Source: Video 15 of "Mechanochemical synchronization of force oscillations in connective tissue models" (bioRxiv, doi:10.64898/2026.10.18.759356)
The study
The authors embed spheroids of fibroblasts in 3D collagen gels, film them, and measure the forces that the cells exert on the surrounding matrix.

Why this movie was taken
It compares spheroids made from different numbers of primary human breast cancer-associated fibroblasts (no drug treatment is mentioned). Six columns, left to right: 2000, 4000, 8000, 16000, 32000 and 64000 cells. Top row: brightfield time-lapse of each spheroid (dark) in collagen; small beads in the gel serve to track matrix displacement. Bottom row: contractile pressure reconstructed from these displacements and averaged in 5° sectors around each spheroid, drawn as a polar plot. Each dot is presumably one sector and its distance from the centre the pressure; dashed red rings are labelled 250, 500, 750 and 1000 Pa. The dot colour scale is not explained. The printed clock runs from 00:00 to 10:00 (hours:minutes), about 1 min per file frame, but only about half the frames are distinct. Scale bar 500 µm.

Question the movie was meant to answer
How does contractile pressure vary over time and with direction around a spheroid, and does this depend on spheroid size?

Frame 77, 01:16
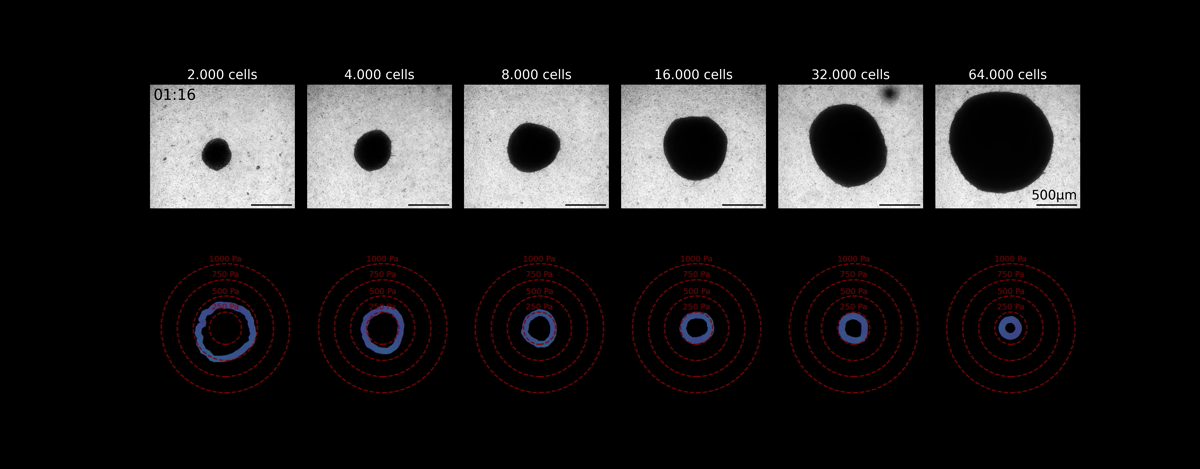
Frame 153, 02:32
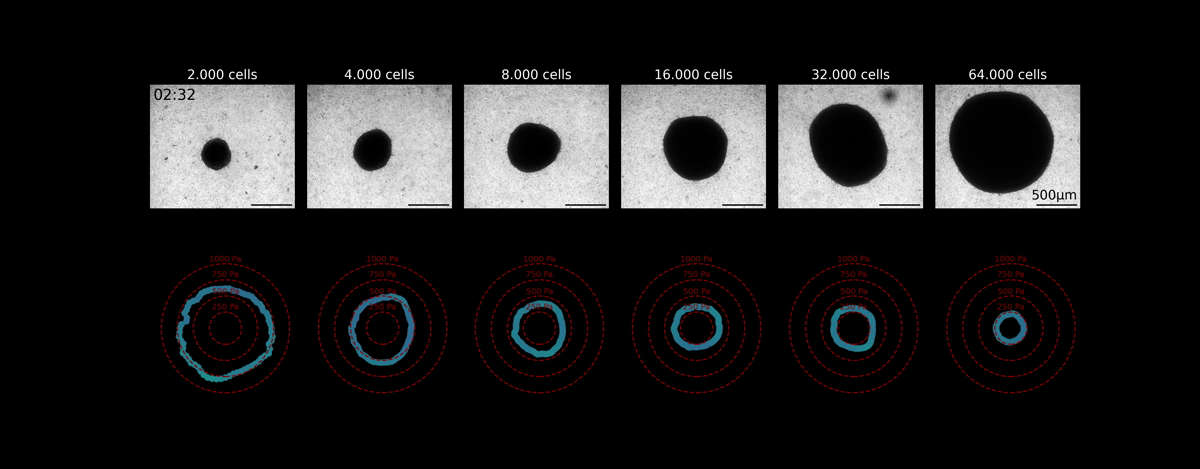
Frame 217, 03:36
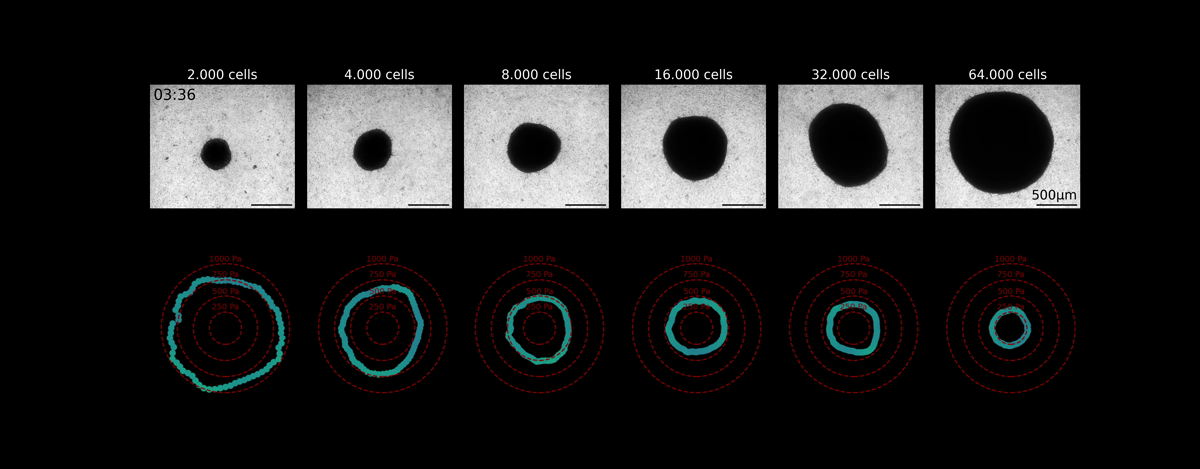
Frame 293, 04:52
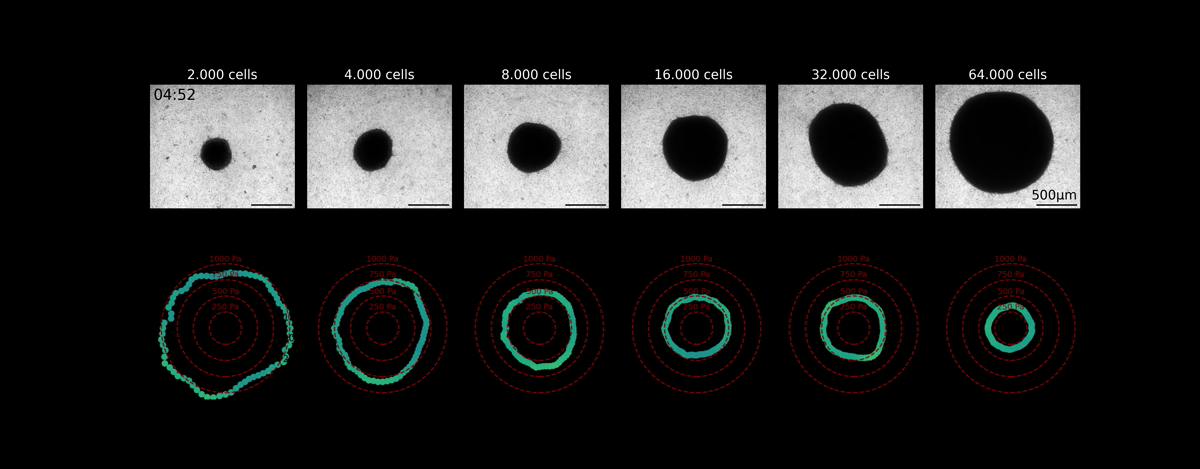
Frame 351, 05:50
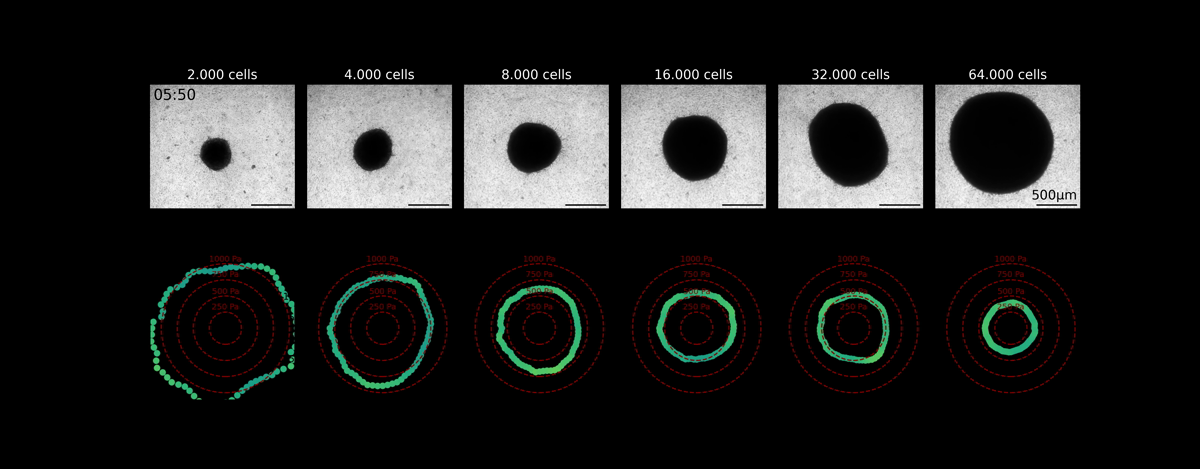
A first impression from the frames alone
Whole-rim relaxations recur as a rhythm on top of steadily rising contraction, each spheroid with its own timing. Seen: pressure falls within about six minutes in all readable directions, recovers and climbs beyond the earlier peak. From about 04:00 this repeats every 20-30 minutes, with 5-9% depth in the smallest spheroids. Example: the 4,000-cell ring is smaller at 05:50 than at 05:42, larger by 06:00, and falls again between 06:46 and 07:08 while the 8,000-cell ring does not fall to match. Established: fibroblasts have calcium- and Rho-dependent contractility and can couple through junctions and matrix tension. Inference: unshared timing argues against stage, temperature or focus disturbance, so each spheroid probably generates a rhythm that synchronises rim cells hundreds of micrometres apart. The background describes no oscillation. Repeated yielding and re-tightening of collagen is an alternative.

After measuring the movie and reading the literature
Fibroblast balls relax and re-tighten in known pulses
Balls of breast-tumour fibroblasts squeeze the surrounding collagen ever harder but briefly let go, around the whole readable rim in the smaller balls, every 20-30 minutes and each ball on its own schedule; this is real, but it is the main result of the source paper and a similar effect was published in 2020.

Fibroblast spheroids in collagen pull the gel inward with rising pressure. The first reader noticed that the rise is broken by brief relaxations, repeated every 20-30 minutes and differently timed in each spheroid, though the background mentioned no oscillation. No cell-free gel was found among the movies opened, and this movie cannot test calcium or myosin.

The observation holds for the sizes claimed. In 4 of 4 spheroids of 2,000-16,000 cells, 77 of 77 detected falls involved every readable sector, although few sectors stay readable in the two smallest. After 4 h the falls last 6-8 min, are 7.2, 6.1, 5.2 and 2.2% deep, and recur at median intervals of 22-28 min. The next peak passes the last in 70 of 73 cases. At 32,000 cells pulses are faster and weaker; at 64,000 opposite sides are barely coherent, so the description stops there.

Beads in the brightfield panels reproduce the pulses with r of 0.93-0.98 up to 16,000 cells, allowing a one-step display offset. The reader's example of separate timing was weak, since the 8,000-cell spheroid fell six minutes later both times. The full record shows no shared signal (p = 0.37); the test always finds 20% shared variance but misses 5% about half the time.

In other movies, collagen at three concentrations gave 48-51 relaxations per spheroid, GelMA and Matrigel 0-1, the vehicle control 57 and ERK inhibition 9, one spheroid each. Gels that are not pulled inward cannot show a relaxation, so the gel comparison is weaker evidence than the drug. ERK inhibition reduced pulses while the gel still moved inward, and the paper's 17 treated spheroids agree. Passive yielding of collagen alone explains this poorly, though matrix mechanics may take part.

The best explanation is active oscillation of the cell collective. That it spreads as mechanical and calcium waves is the paper's evidence, not mine. Blocking connexins raised pulse frequency, so gap junctions tune the pulses but are not shown to be required. The pacemaker is unknown, and intervals are too irregular to call it a clock.

None of this is new. The preprint's abstract, Fig. 1c-d, Fig. 7 and Extended Data Figs. 18, 19 and 22 report and plot it, including the same six sizes, and the movie's own legend says force oscillations. Synchronised twitches of about 20 min in primary Luminal B spheroids were published in 2020 (PMC7192581). What remains is a formal check of independent timing.

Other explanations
1. Stage, focus or temperature disturbance (<2% as the main cause). Against: no common signal in six spheroids, with 20% shared variance detectable in all control trials; radial motion remains after removing median translation. Limit: a 5% shared component would be missed in half the trials.
2. Reconstruction or display artefact (<2%). Against: brightfield motion r 0.93-0.98 up to 16,000 cells; repeats in raw brightfield movies. For: ring and image are offset by one step, and two panels clip; clipped sectors were excluded.
3. Passive yielding and re-tightening of collagen as the pacemaker (about 5%; a contributing role is likely). For: strong pulses only in collagen; gel weakens on cyclic strain above 2% (ED Fig. 7). Against: ERK inhibition reduces pulses while force stays high; EGTA suppresses pulses while contractility rises. Not tested: cell-free gel.
4. Independent single-cell fluctuations (<2%). Against: 77 of 77 falls span all readable sectors up to 16,000 cells. At 64,000 cells coherence is too low to use this argument.

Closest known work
PMC7192581 (eLife 2020, opened), nearest earlier paper: spheroids of primary Luminal B breast cancer cells in collagen show repeated twitches from 2 h, synchronised across the spheroid and radially symmetric, about 20 min each (15 min contraction, 5 min relaxation), 2-20 uN on 200-400 uN. Same kind of event and force method; differs in the named cell source, and has no size series, sectors or mechanism in the passages read.
PMC13738475 (the source preprint, opened by DOI): contains the finding.
PMC3653915 (opened): single myofibroblasts, calcium oscillations with 65-84 s periods linked to small contractions; far faster and not collective.
PMC12395394 (abstract only): theory of excitable tissues with stretch-activated contractility.
Left as new: no biology; only a formal test of independent timing.

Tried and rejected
First event script failed on a print format, rerun in a check. Shared disturbance: shuffle test (22) with injected positive control (36). Plotting artefact: optical flow on brightfield (23). Other gels and ERK inhibition; a check removes the frozen frames after 24 h in the SI Video 9 collagen panels, which had diluted a check. Measurements against me: a low threshold (0.1% of radius) counts 85 outward events in Matrigel, produced on a steady slow outward drift, against 1 at 0.3%; GelMA-low has a nominal 23-min spectral peak at noise amplitude (0.010 px); spectral peaks for 2,000 and 32,000-64,000 cells (18.9, 12.9, 10.9 min) differ from some median intervals (28, 14, 22 min), because intervals are irregular and 64,000-cell detection is unreliable.

